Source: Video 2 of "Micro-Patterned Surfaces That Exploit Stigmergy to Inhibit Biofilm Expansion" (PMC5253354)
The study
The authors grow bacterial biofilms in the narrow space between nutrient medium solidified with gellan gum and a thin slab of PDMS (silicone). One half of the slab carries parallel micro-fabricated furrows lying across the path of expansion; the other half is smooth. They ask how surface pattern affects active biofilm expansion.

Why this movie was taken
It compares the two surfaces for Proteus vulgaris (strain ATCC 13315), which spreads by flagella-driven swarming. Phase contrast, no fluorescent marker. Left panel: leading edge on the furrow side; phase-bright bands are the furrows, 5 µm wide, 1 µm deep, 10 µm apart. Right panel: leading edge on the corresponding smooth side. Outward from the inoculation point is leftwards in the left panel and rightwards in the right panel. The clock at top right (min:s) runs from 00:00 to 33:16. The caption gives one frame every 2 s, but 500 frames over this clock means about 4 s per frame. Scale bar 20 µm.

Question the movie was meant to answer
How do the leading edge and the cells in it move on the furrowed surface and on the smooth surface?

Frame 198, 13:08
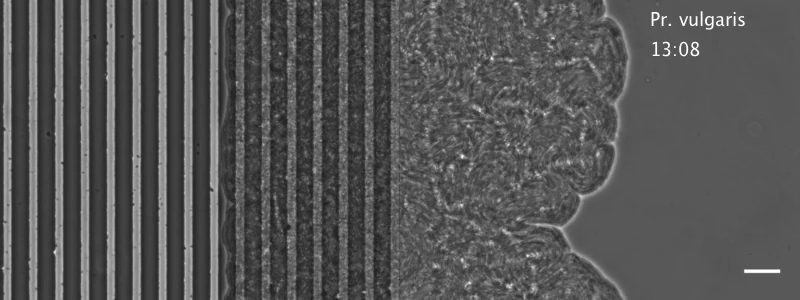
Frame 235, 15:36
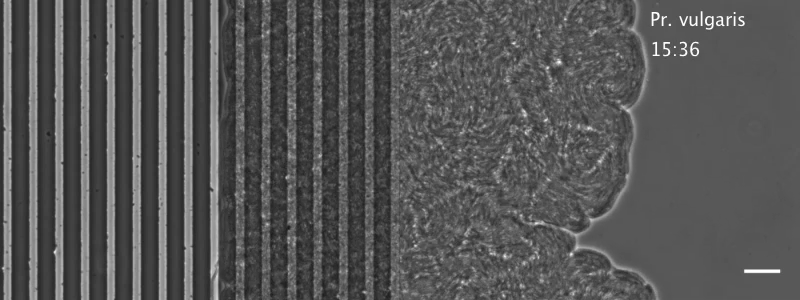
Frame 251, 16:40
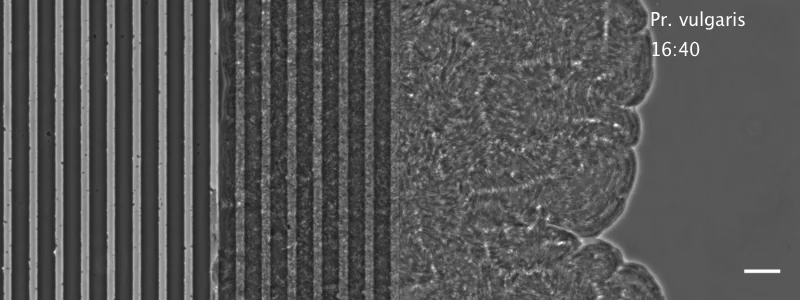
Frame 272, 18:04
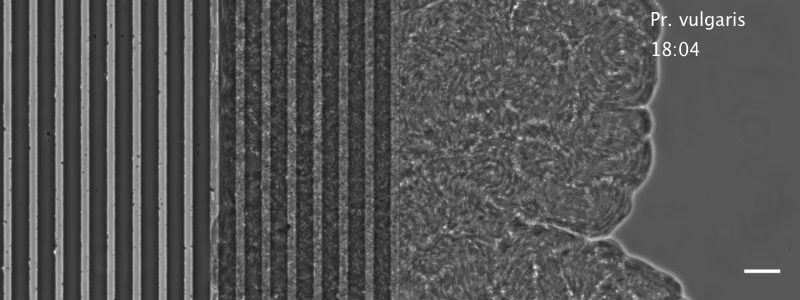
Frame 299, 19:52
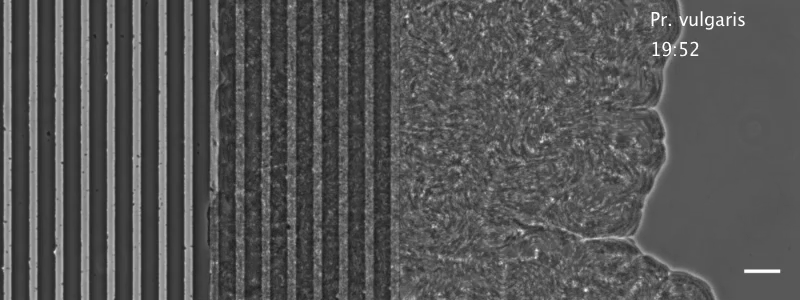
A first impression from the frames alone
A closed cleft leaves a stationary scar that moving cells do not erase for over 20 minutes. Seen: when the two flanks of the deep cleft meet, a thin continuous bright line remains. Its inner part and its bend keep the same position to the end, while the rim moves on by tens of micrometres and cells beside it keep realigning. The line traces where the cleft tip used to be, so it records front history. Inference: a boundary held only by cell alignment should drift or dissolve like the other seams here, so something fixed is likely, such as a gel crease, a silicone line still stuck to the gel, trapped fluid or deposited matrix. In interstitial biofilms of other bacteria, furrows made in the medium by cells are known to guide later cells. This would be the opposite case, a relic acting as a partition between groups.

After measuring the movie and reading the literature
Merging swarm lobes leave a fixed line
In one Proteus swarm between gel and silicone, the closing of one deep notch left a line about 1.7 µm wide that stayed at the same spot for up to about 21 minutes among moving cells; what the line is made of was not tested.

The cause of this line was not tested: the movie holds no gel height, gap height, matrix stain or marked cells, and there is one strong example, in the one smooth-side Proteus field available. The line itself is real. Before the swarm arrived, its path was featureless; afterwards it stood 25-50 grey levels above its surroundings to the end, while shifted curves gave about 0. It is about 1.7 µm wide. The means of its two lasting parts moved half a pixel or less over frames 260-485, while the rim went on about 118 µm. The inner part lasted about 21 minutes, the part beyond the bend about 17.

The first reader's claim needs trimming. The line is partly erased: its outer piece faded abruptly near frame 378 and stayed weak, and the bend opened briefly near frame 440. The inner end dipped almost to background near frame 252 for about 10 seconds and was back at full strength within about a minute, in the same place. That favours a fixed feature over a seam held only by cell alignment, though so short a gap does not exclude the seam. The inner part marks where the upper flank had halted before the cleft closed, rather than exactly the notch tip. It is not a general rule either. A second, weaker line formed at another notch, but only 7% of cusp points outside the main cleft later lay on a strong line, against 2-4% in controls, and a whole-field test found no link.

The simplest reading is mechanical. The swarm prises soft gel from silicone, and its bright rim marks the edge of the opened gap. Where two rims meet, a thin strip stays closed. The line starts as a continuation of the rim with similar brightness. Cells close by align weakly along it, but so, on one side, do those by the faded segment. Motion across the inner part is low; at the outer part it is hardly distinct from controls, and nearby regions without a line are also slow. In the P. aeruginosa movie one enclosed cell-free island lasted, shrinking by 40%, but a smaller one vanished, which counts against thin strips lasting. A gel crease or deposited material remains possible. That the line divides the swarm is untested.

The source text read and Figures 1, 4 and 5 do not mention or show it; Figures 2, 3 and 6 were not opened. The nearest work opened reports furrows pressed into gel by Myxococcus, seen as stable phase-bright trails. What remains new is a fixed line where two lobes of one swarm meet. Lifting the silicone and profiling the gel would decide it.

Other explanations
(a) Lasting gel crease or ridge with the gap open above it: 0.18. For: returns in place. Against: abrupt loss of the outer part. Not separable here from the favoured reading.
(b) Matrix, slime, debris or stuck cells left at the closure: 0.17. For: fixed, with a dark band along its lower side. Against: it is rim-like and bright from the first frame, with no slow build-up.
(c) Trapped liquid or air thread: 0.07. Against: no beading or steady shortening is evident.
(d) Boundary held only by cell alignment: 0.05. Other bright seams appear and vanish within seconds to tens of seconds. The gaps that refill are short (mostly 8-36 s), so this is unlikely rather than excluded.
(e) Pre-existing scratch or dirt: 0.02. Flat before arrival.
(f) Drift or codec artefact: 0.01. Drift is small, and texture renews (frame correlation 0.37 at lag 1, 0.01 at lag 10).

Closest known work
Nearest opened: PMC4881031 (passages). Myxococcus xanthus forges furrows in gel that appear as stable phase-bright trails and match profilometry. Same: fixed, phase-bright trace of past movement in an interstitial assay. Differs: an excavated path that carries traffic, with topography measured; here, topography is unmeasured and the line lies where two lobes met. What is left as new: a fixed line at a closed cleft within one Proteus swarm.
PMC5253354 (opened): recalls P. aeruginosa furrows about 0.2 µm deep in gellan that guide later cells; same assay, but no such line.
Gloag 2013, tried as PMC3710876: not available, not read.
PMC3764213, PMC6682164 (abstract openings only): lines or exclusion between different Proteus strains; here one strain meets itself.
PMC6299137 (abstract opening only): a passive/active boundary in a Serratia swarm is eroded by flow.
Nine searches of titles and abstracts found no report of this line; that is weak evidence of absence.

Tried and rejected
Pre-existing mark: rejected. Drift or codec: rejected. Alignment-only seam: unlikely, not excluded. 'Every cusp leaves a scar': not supported. Velocity correlation across the line as proof of a partition: uninformative, since same-side controls at 16 px were also near zero. Reduced motion across the line: suggestive for the inner part only. Furrow panels: not testable. Guessed id for the companion furrow paper opened an unrelated article.

